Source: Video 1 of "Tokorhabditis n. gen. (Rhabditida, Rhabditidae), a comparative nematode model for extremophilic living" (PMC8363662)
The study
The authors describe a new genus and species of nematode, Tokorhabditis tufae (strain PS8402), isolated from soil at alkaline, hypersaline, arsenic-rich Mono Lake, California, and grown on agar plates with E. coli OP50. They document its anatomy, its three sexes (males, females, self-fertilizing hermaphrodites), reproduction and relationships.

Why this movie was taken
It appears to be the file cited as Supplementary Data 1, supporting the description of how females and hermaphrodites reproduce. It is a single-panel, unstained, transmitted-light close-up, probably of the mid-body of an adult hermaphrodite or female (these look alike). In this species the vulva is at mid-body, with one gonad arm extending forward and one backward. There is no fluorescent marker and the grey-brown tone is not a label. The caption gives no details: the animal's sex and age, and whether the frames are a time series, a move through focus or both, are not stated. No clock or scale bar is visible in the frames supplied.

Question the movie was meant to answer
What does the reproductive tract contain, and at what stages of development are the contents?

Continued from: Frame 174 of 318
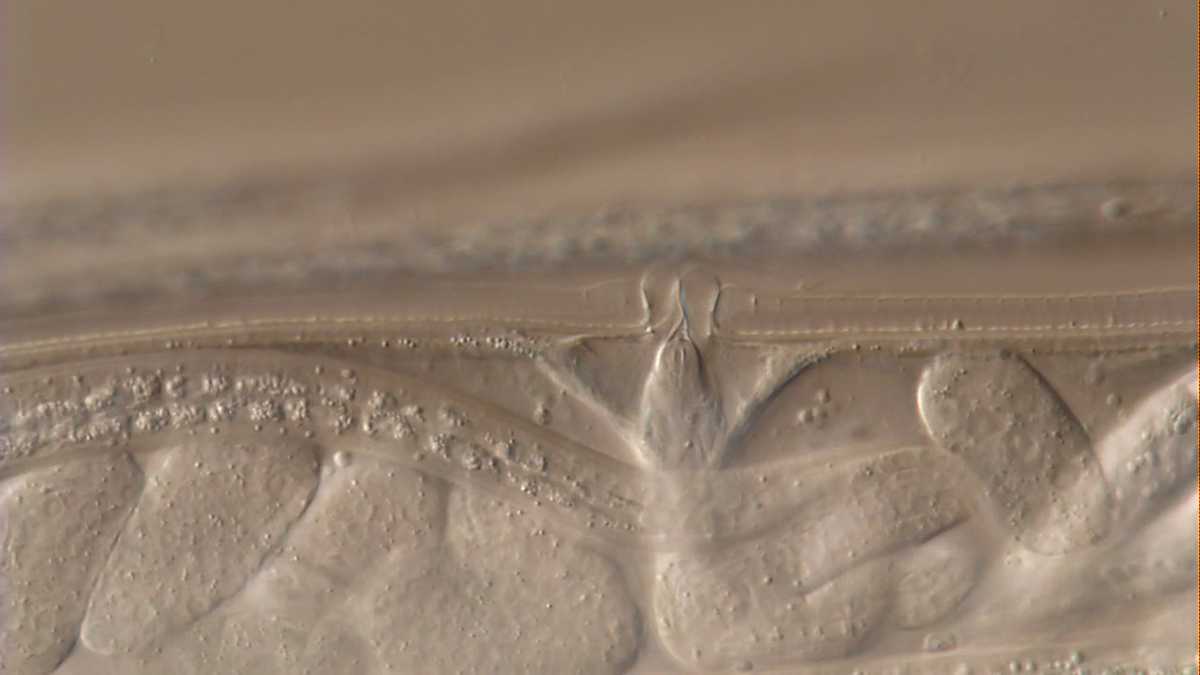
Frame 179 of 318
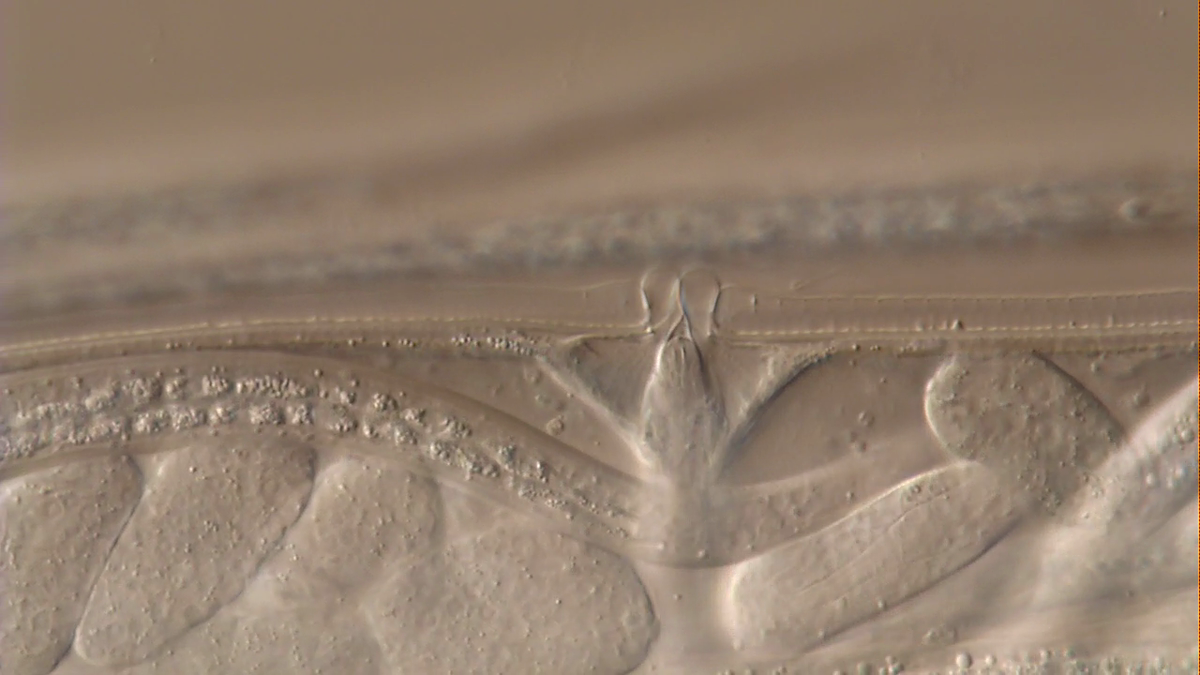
The folded embryo rolls or slides within the uterus until only one of its limbs is left in view. First its inner bend rounds up and the cleft between the limbs lengthens through that end. The smaller limb then sinks away from the vulva and is lost, and by the last two frames the remaining limb lies nearly still as a straight, blunt-ended cylinder. The vulva stays sharp, so muscle activity in the embryo or a roll under pressure fits better than refocusing alone. The connecting bend is now hidden, so the limbs could even belong to two neighbouring bodies.

Fine parallel lines run along the limb's axis, probably the lumen or lining of a forming gut or pharynx, which favours advanced organ formation. No pharyngeal bulb settles whether it has hatched.

The early embryo tilts away from the vulva and its deeper end is overlapped, but smooth nuclei persist. An embryo beyond the vulva creeps slightly toward the vacated space. The probable juvenile head pauses in the birth canal for most of the interval, so its advance comes in bouts; the outer lips stay closed.

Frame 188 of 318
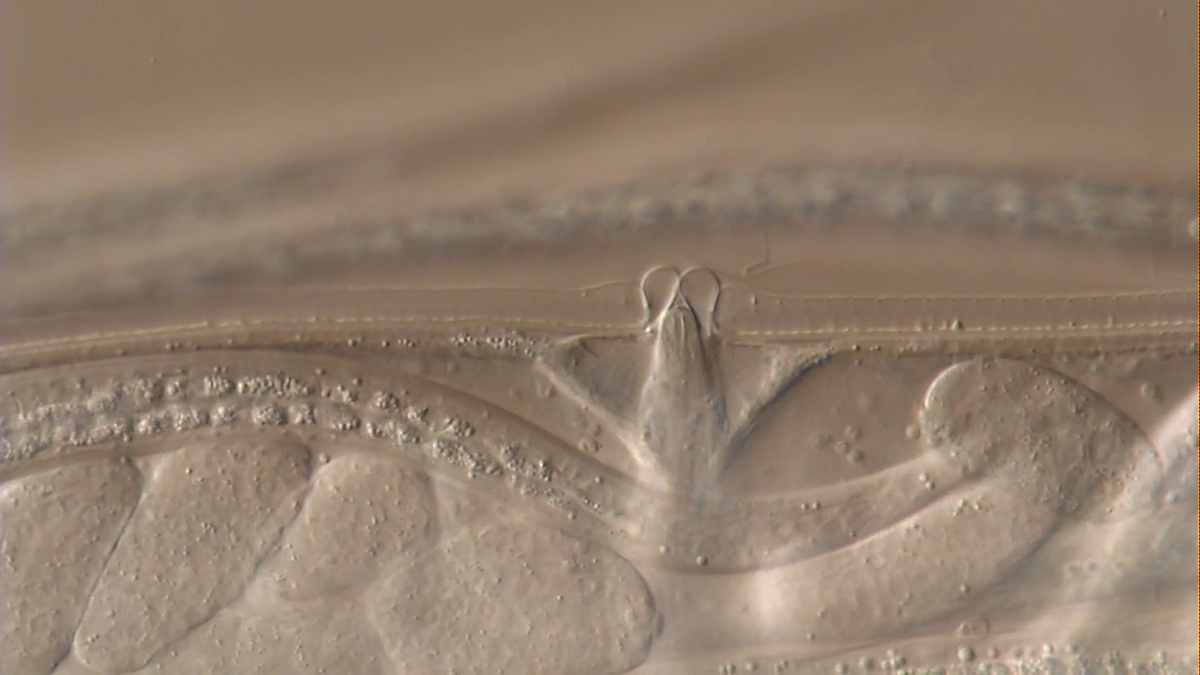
The juvenile's head resumes its way out and reaches the vulval lips. The smooth, tapering tip with its paired lines slides steadily outward, parting the slit ahead of it until only the two rounded lips still meet over it. Lengthwise streaks behind the tip reach past the straps and into the mother, so this is a long body rather than a short plug of lining. Because the brood and body wall hardly move, the juvenile's own push or local vulval action explains this better than general pressure.

The elongated embryo's axial lines fade as its surface granules appear, probably a change of depth that says nothing about its gut or pharynx.

The early embryo shows several smooth, rounded areas with distinct rims, probably nuclei, in its wider part. They creep away from the vulva while the blunt end nearest the vulva rounds off, and no division is visible. The cleft between it and the elongated embryo softens until their outlines nearly run together. The elongated embryo's end may be curling over that blunt end, so the outline could be shared by two overlapping bodies. Nothing is released yet.

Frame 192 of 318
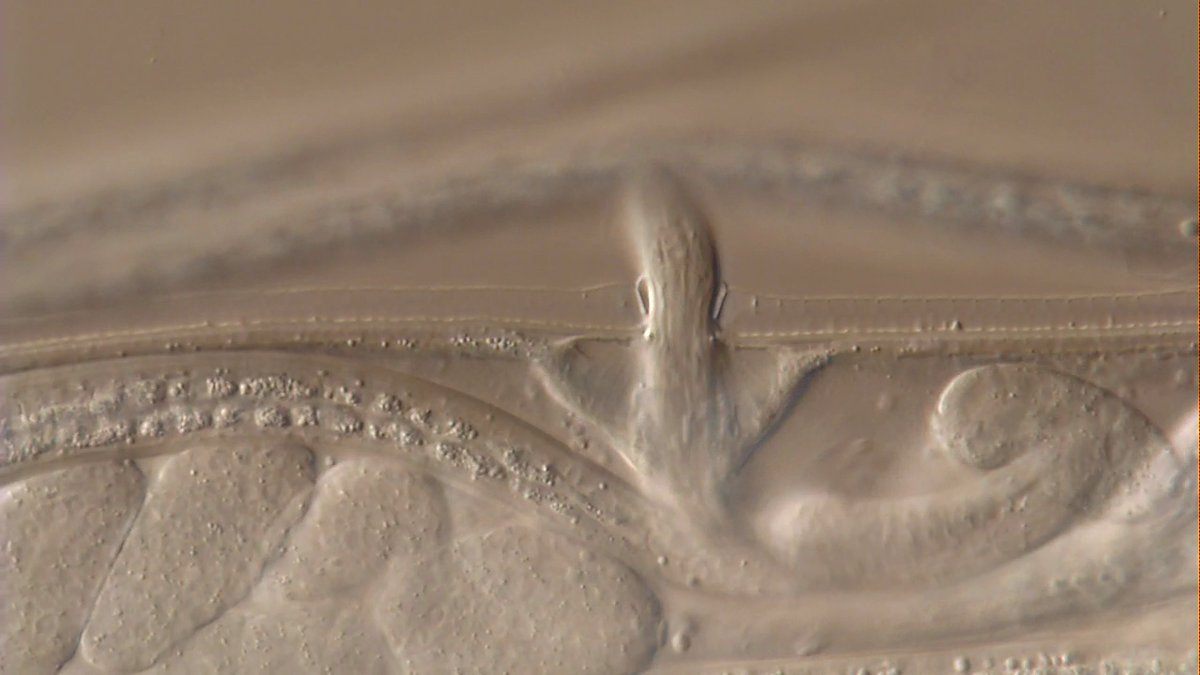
The vulva has opened and the juvenile's head and forebody are out. The tip that had crept up to the lips clears them, and a blunt, lengthwise-streaked column now stands outside, continuous with the body that filled the birth canal. The lips splay to either side, and the straps to the body wall stay taut, as expected if vulval muscles hold the passage wide. The emergence happens within one frame step, yet the embryos across the vulva and the worm outside shift only a little in that step, so a truly fast exit is more likely than a long gap in the recording.

Those embryos do begin to move, the whole row stepping a little toward the vulva as the juvenile's bulk leaves, whereas they had been almost still before.

Inside, the elongated offspring lies closer to the vulva and its other end curls into a tight hook. The hook lies where the early embryo's blunt end was, so it probably overlaps that embryo; the early embryo's nuclei remain visible just beyond it. They are therefore probably two offspring at different stages.

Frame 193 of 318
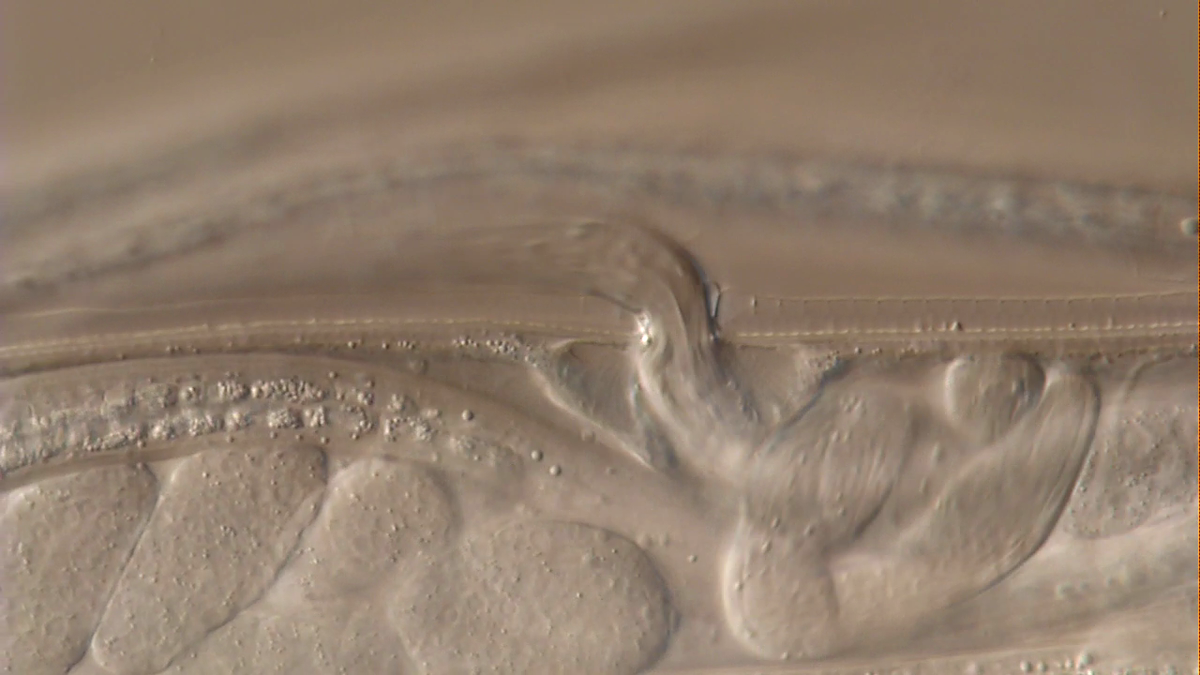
The mother is delivering a live juvenile. The emerging body has lengthened outside her and bends sharply over one vulval lip, with its far end blurring along her cuticle, as only a long, flexible worm could. The straps remain taut around the passage, consistent with vulval muscles still holding it open.

Inside, the part leading to the vulva tilts toward the elongated offspring, which has refolded into several smooth limbs with fine lengthwise lines. This could be the rest of the emerging juvenile or a sibling pressing behind it; the junction is too blurred to decide. Such refolding within one frame step suggests active bending or displacement by the departing body, not growth.

A granular body beyond the coil comes clear, with smooth, rounded nuclei. It is most likely the early embryo, now uncovered and pushed farther from the vulva. Across the vulva, the unelongated embryos step toward it together while keeping their rounded form, probably filling the space being vacated, so different stages coexist.

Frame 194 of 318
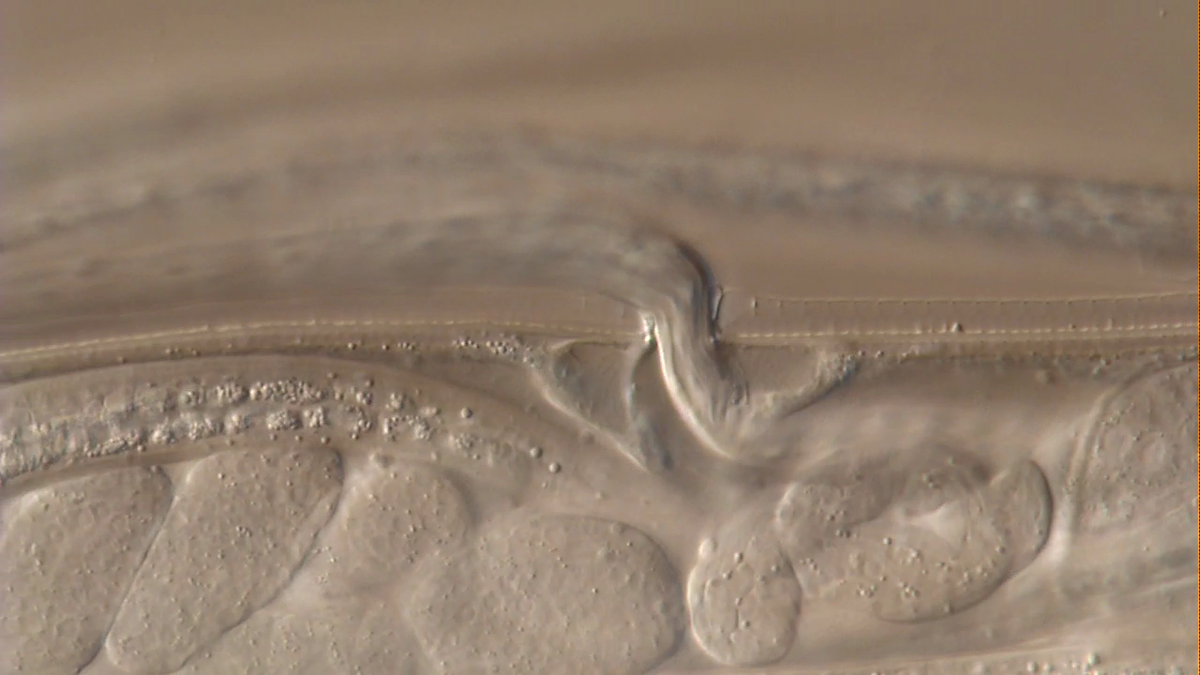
A juvenile is now leaving through the vulva, and much more of it lies outside than before. Its free part has become a long, cylindrical, granule-textured body running far along the mother's cuticle. The vulva squeezes and bends it sharply as it passes. The lengthwise folds there are probably compressed juvenile cuticle or stretched vulval lining. The juvenile's own crawling, maternal muscle and internal pressure could all drive the exit.

Inside, the emerging body curves under the strap and blurs above a coil that now has its own rounded, granule-bearing limbs around a clear gap. The coil is therefore more likely a folded sibling, probably a late embryo, than the rest of the juvenile I had considered, though depth hides any connection. Beyond it, the early embryo shows large nuclei, at least one ringed by granules. Across the vulva, the whole row of unelongated embryos moves toward it by about as much as in the previous step, while the probable gut hardly shifts along the body, so the brood is filling the space that the juvenile frees.

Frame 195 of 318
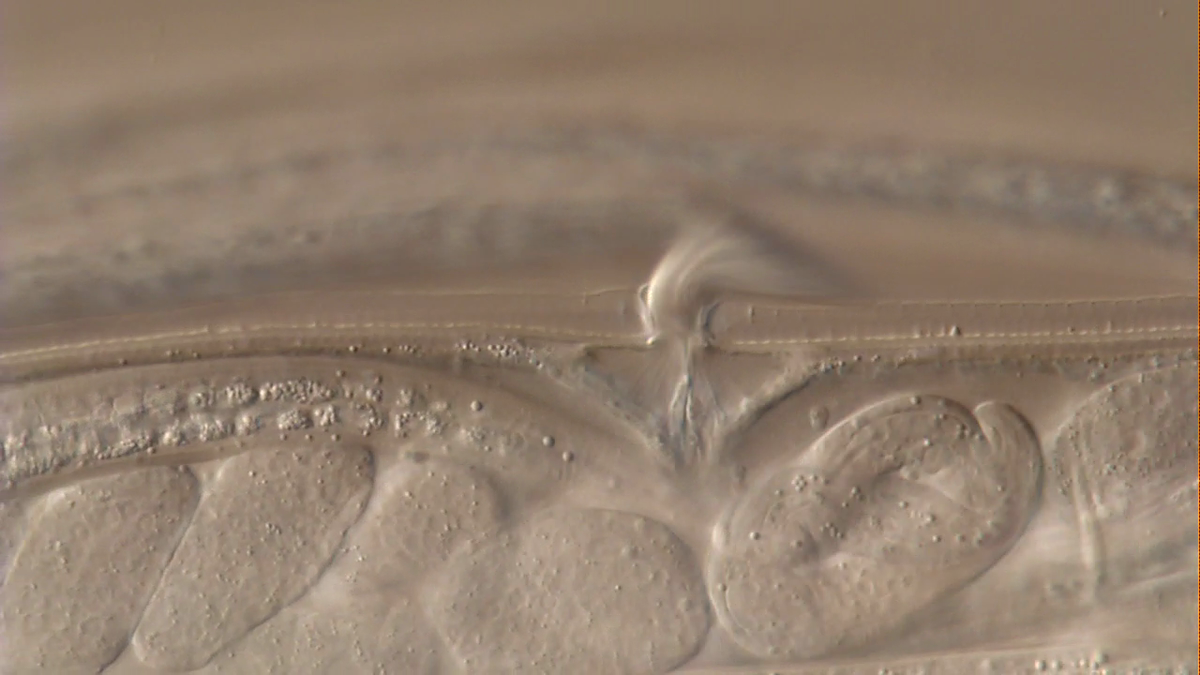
The mother has passed nearly all of the juvenile, and her birth passage is already collapsing behind it. Inside the body wall, the thick, streaked column has given way to a narrow, pleated channel between straps that again form a symmetrical V, as expected when stretched lining recoils and vulval muscle relaxes. The lips still gape around a short, curved end that bends over the opposite lip and tapers into a blur, probably the juvenile's tail flicking as it pulls free. No anus or tail tip is resolved, and actual separation is not yet visible.

The blurred body beneath the strap has gone, so it was probably the rest of the departing juvenile. The coiled sibling now fills that space as a compact oval with folded limbs and a hooked tip, which confirms that it is a separate offspring. It is probably a late embryo or an unhatched juvenile. Across the vulva, the unelongated embryos make their largest step toward the opening just as the last of the juvenile leaves, consistent with falling crowding and a mixed-stage brood.

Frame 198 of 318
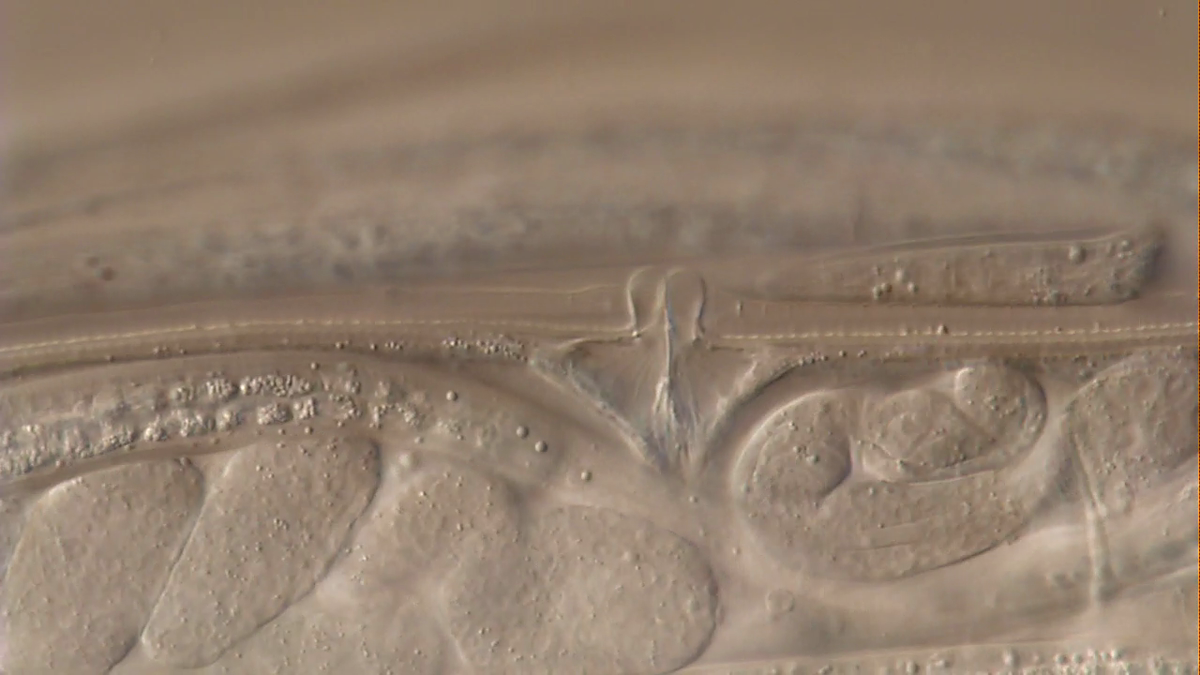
The mother has completed the birth. By the first frame after the last note, nothing bridges the vulva any more, and its two rounded lips meet over a closed slit, while the pleated channel and V-shaped straps hold steady. Such quick closure fits elastic recoil of the cuticle-lined passage and relaxing vulval muscle. The next offspring is not pushed out with the first.

Outside, a granule-bearing body lies along her cuticle and slides away from the vulva, fast and then slower. It is probably part of the newborn crawling off, although the other worm nearby could be its source, and its blunt end may simply be where it bends out of focus.

The retained sibling refolds at every step, ending as several turns packed into an oval, with fine lengthwise lines in its outer limb. Since its neighbours barely move, its own body-wall muscles are probably working. A smooth outline spanning its turns briefly suggests an enclosing envelope, so whether it has hatched is unresolved. The unelongated embryos show no advance.

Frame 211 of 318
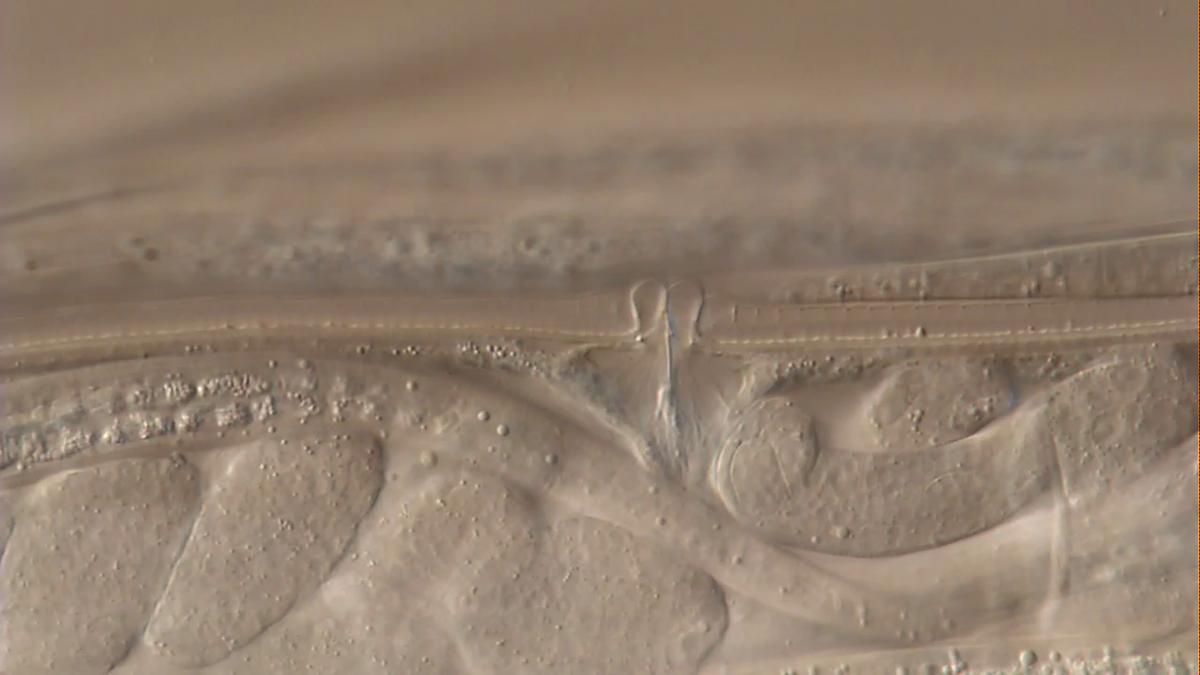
The retained sibling loosens its coil in one quick movement, then holds almost still. Early in the interval its packed turns open into a broad bend, with one rounded end tucked beside the vulva and an oval part beyond a clear gap. Its neighbours barely shift, so its own muscles probably drive this. In the tucked end an axial line sharpens inside a smooth-edged organ, most likely the pharynx and its lumen, which would make this the head end, though focus may have revealed it. I no longer see an outline spanning the turns, which weakens my envelope reading without proving that it has hatched. The oval part's connection is hidden.

Beyond the sibling, the early embryo keeps its large nuclei against the body wall. Beneath the closed vulva, the granular band now appears to continue as a smooth, narrowing tube passing under the sibling. That supports one long organ, probably maternal gut. Outside, the probable newborn's blunt end slides out of view before its body nearly stops. The unelongated embryos show no advance, and the mother begins no second birth.

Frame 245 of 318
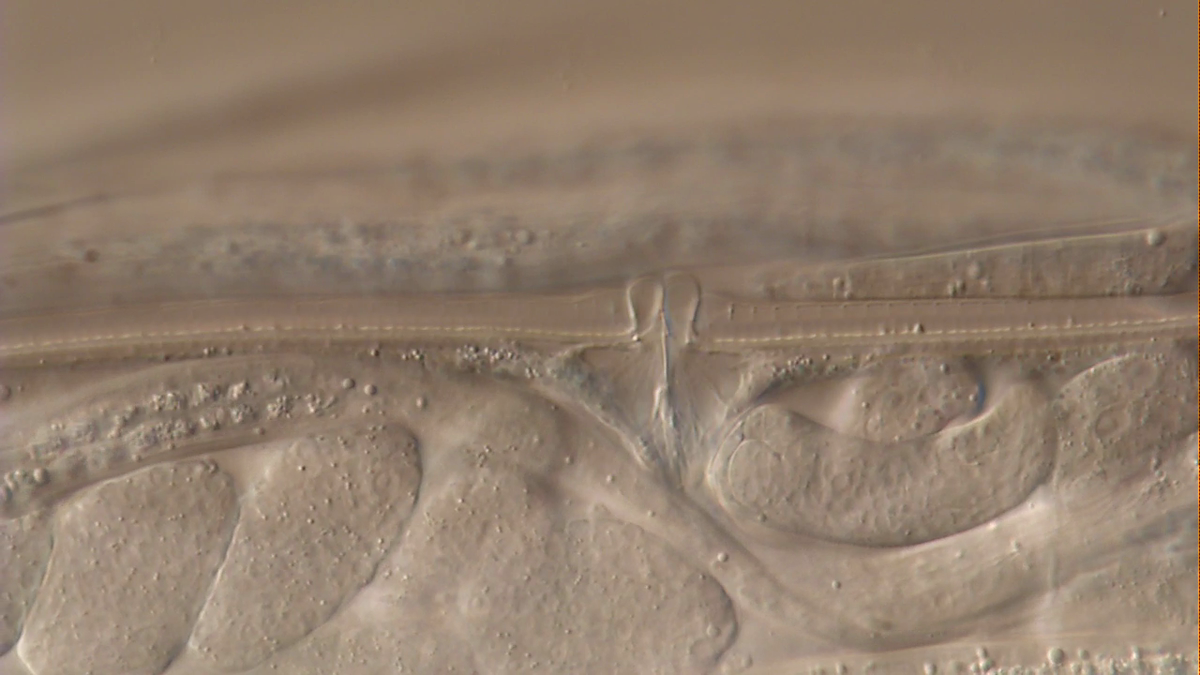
The sibling left beside the vulva folds up again, while the rest of the brood is pushed toward it and no second birth begins. Over the second half of the interval its far end bends up around the oval part and a sharp crease forms where they meet. The notch around its tucked end is mostly lost, and the organ inside that end is now seen as a smooth oval, probably pharynx, leaving a kidney-shaped outline. The bend is gradual and coincides with the advance of the embryos across the vulva, so compression could contribute as well as the sibling's own muscles. The oval is probably another limb of the same animal. The part beyond has its own boundary and the same large nuclei, some with a nucleolus, as before; it is the early embryo, still undivided as far as I can see.

Across the vulva, the unelongated embryos move toward it, almost entirely in the later frames, and the far ones more than the nearest. A rounded lobe pushes against the narrowing tube, blurring its outline. The droplet clusters in the probable gut loosen and soften, more likely through tissue shift or focus than consumption of stores. These embryos show no advance in stage. Outside, the probable newborn's blunt end slips back into view.

